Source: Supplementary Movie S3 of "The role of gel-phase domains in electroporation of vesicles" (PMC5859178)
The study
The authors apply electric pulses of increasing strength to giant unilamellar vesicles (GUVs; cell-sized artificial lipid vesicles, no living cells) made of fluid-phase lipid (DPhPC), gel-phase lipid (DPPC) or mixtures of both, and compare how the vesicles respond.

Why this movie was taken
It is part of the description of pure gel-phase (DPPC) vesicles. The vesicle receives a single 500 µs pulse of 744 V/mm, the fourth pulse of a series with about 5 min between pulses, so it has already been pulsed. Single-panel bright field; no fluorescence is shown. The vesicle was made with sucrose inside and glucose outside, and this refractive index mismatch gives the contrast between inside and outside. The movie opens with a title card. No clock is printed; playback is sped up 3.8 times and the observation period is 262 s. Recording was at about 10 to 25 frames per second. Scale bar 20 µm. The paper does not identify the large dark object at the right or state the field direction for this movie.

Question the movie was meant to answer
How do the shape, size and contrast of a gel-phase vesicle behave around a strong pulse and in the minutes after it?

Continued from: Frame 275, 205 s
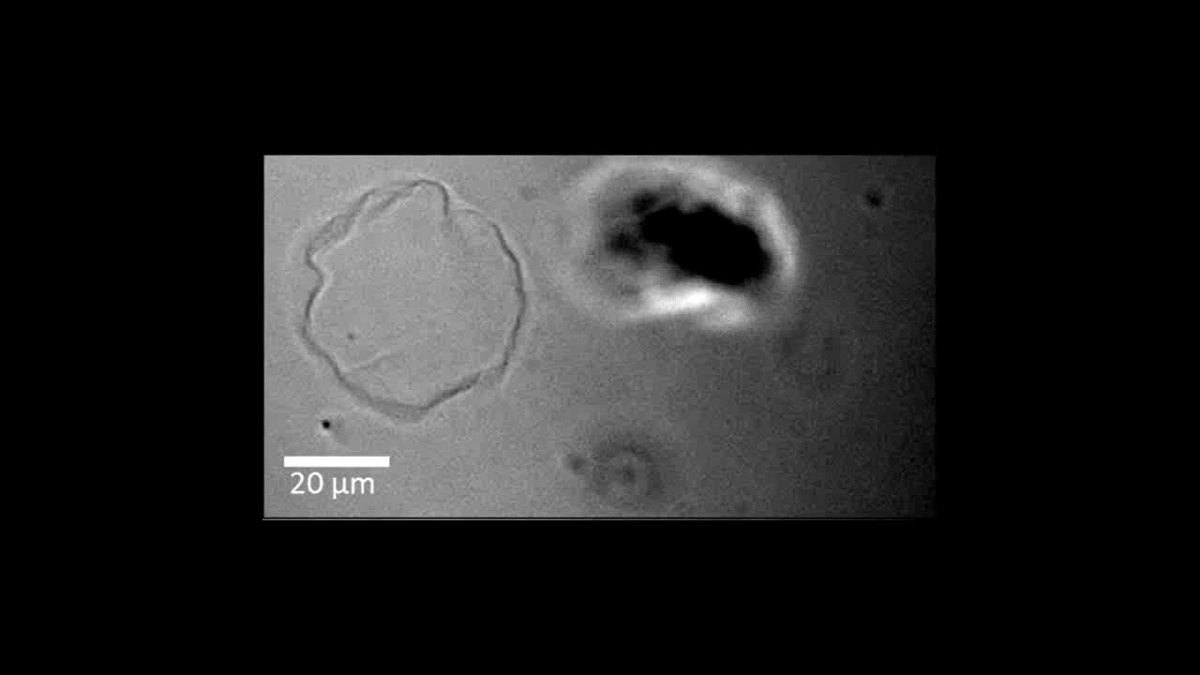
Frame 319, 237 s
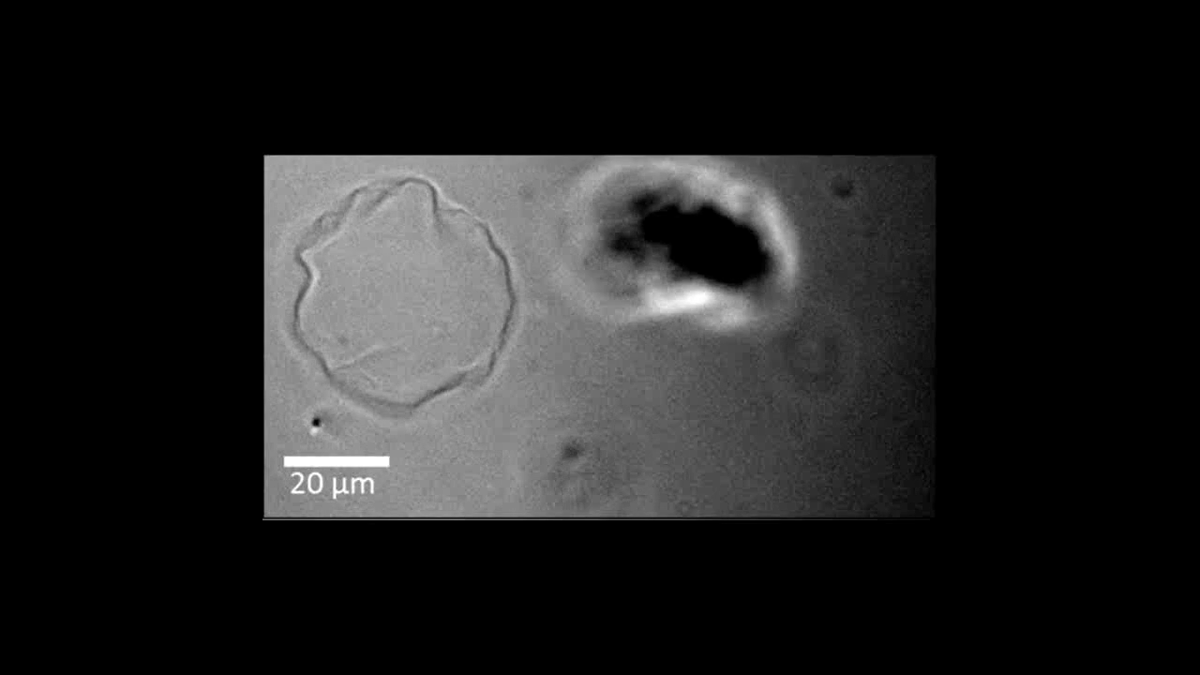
The shell has stopped recovering and is carried along as one stiff, crumpled piece. Over about half a minute it stays near 42 by 46 µm and keeps its notch, doubled contour and lower corners, while drifting roughly 2 µm away from the dense object and perhaps turning a few degrees. Suspended specks move the same way, one of them about 6 µm, so weak flow at different depths probably carries them all; the stationary dense object is presumably stuck to the chamber.

Keeping this shape while moving shows that the remaining damage is held in the membrane: recovery of overall roundness has stalled, and gel DPPC cannot easily erase tight folds. The hooked edge now runs inward as a longer line, and a second crease inside the opposite lower rim is clearer. Slight refocusing or turning could reveal both, so they need not be new. The hook is therefore more likely a fold across the shell than the free crack lip I suggested. Interior contrast is unchanged, leaving sealing unproven.

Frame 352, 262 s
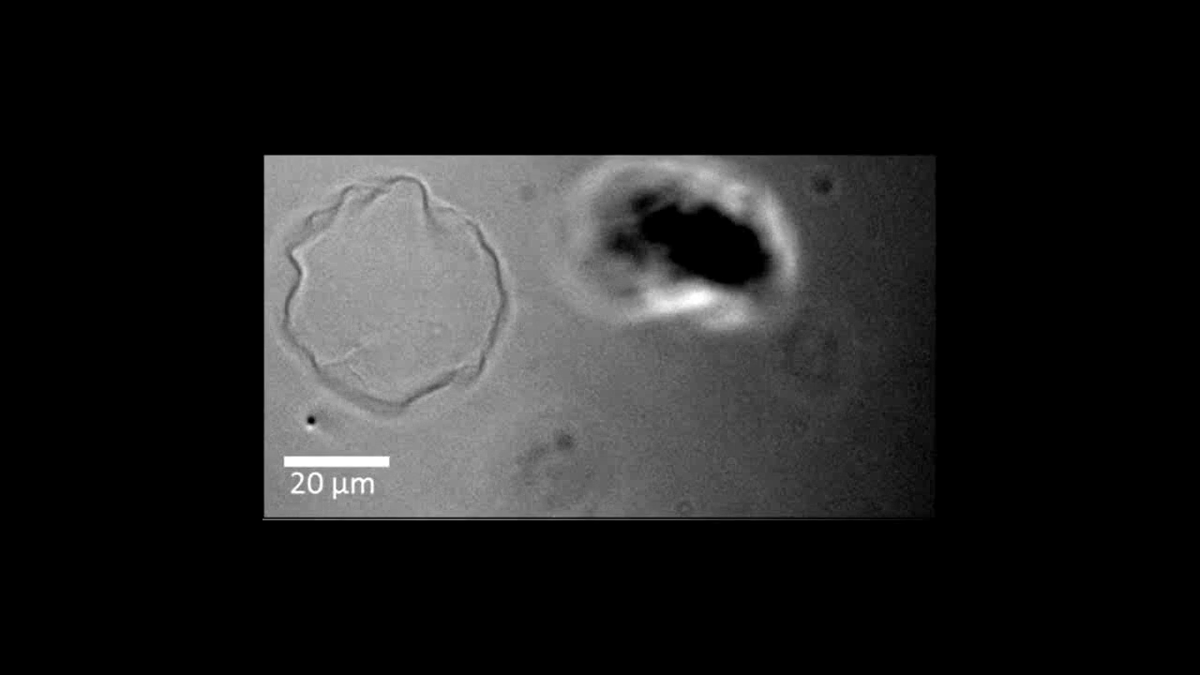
The shell ends the observation as a stiff, crumpled but roughly round vesicle that is no longer visibly recovering. It still measures about 42 by 45 µm and keeps its notch, doubled contour and overlapping lower corner while drifting another 2 µm or so away from the stationary dense object. Specks drift the same way by different amounts, from about 1 to 4 µm, so weak flow remains the likely carrier.

The small changes are in the folds: the line running inward from the hook fades, the crease inside the opposite lower rim looks shorter, and the scallops beside the notch look sharper. The dense object looks the same throughout, so a slight turn or change in the vesicle's own height is likelier than refocusing, though unfolding could explain these as well.

Overall, the DPPC shell regained most of its original size but not its smoother outline: its mean diameter has held near 42 µm since the cut, some 4-6% below the 44 µm before the pulse. Membrane stored in the wrinkles together with some lost volume would explain a slightly smaller outline without loss of lipid, but one focal plane cannot show this. Gel lipid thus seems able to recover from large deformation yet unable to erase tight folds. The interior contrast stayed faint before and after the pulse, so sugar loss and complete sealing remain unproven.

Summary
This vesicle is a closed DPPC shell whose packed gel lipids can bend, fold and crack but flow very slowly. It has no cellular repair machinery. Label times include a title card and a pause, and omit about a minute, so they are not recovery times. Before the pulse (22-43 s) the shell was faceted, nearly round and 44 µm across. At 44 s the pulse left it about 52 by 36 µm, with folds along the field and a rim gap of about 25 µm at the anode-facing end, which the authors mark as a crack. A speck within its outline jumped about 15 µm toward the cathode while one outside jumped 4 µm toward the anode. The shell then became box-like. After the pause (from 99 s), the torn end drew in, a faint rim spanned most of it within about 10 s, and its outline looked nearly closed by 140 s. A segment stayed outside the new arc, one corner stayed faint, and the shape almost stalled at 46-48 µm until 186 s. After the skipped minute (205-262 s) the shell lay about 70 µm away, roughly round at 42 by 45 µm but crumpled. I assume it is the same vesicle. The small round body once seen within its outline stayed behind, so it was never enclosed.

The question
The movie answers this partly. Shape is clear: the 25 s frame shows a faceted sphere, 99 s an elongated, folded shell with a missing rim, 158 s a box-like shell that looks nearly closed, and 262 s a roughly round, crumpled one. Size recovered most of the way: mean diameter ended steady, but some 4-6% below its start. One focal plane cannot give area or volume, and the cut hides how the late rounding happened. Contrast is the weak point: the interior nearly matched its surroundings before and after the pulse, differences of a few per cent are lost in the uneven light, and rim changes at 141-158 s followed focus. The rim's return at 99-140 s happened at steady focus, so it probably comes from the membrane itself. Sugar loss and complete sealing remain undecided here. For comparison, the study's DPPC vesicle pulsed at 595 V/mm (Movie S2) stayed round while its rim contrast faded strongly and its outline shrank by about 5%.

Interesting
First, the large gap opened at one pole only. An older flaw from cooling or earlier pulses could have set the site. I am moderately sure of the crack, since the authors mark it, but some of the missing rim could be tilted membrane that later turned back into profile. Reversing polarity, and comparing unpulsed vesicles under fast fluorescence imaging, would test this.

Second, the torn end closed over tens of seconds with a segment left outside. The outline first ran into that segment, then switched to a line inside it. Crack lips may have overlapped instead of fusing, or the two lines may be one fold running behind the dense object; confidence is low in choosing between them. Confocal imaging of labelled lipid, plus dyes of different sizes added at set times after the pulse, would show the geometry and whether it leaks.

Third, the shell rounded late yet stayed crumpled and slightly small. Its envelope may have lost roughly 10-20% of its volume during the pulse and regained part of it, implying fluid crossing a leaky membrane, with spare membrane held in wrinkles. Confidence is low, because this assumes rotational symmetry and the vesicle's identity across the cut. Uncut three-dimensional imaging, repeated near 41 °C, would test both refilling and lipid creep.

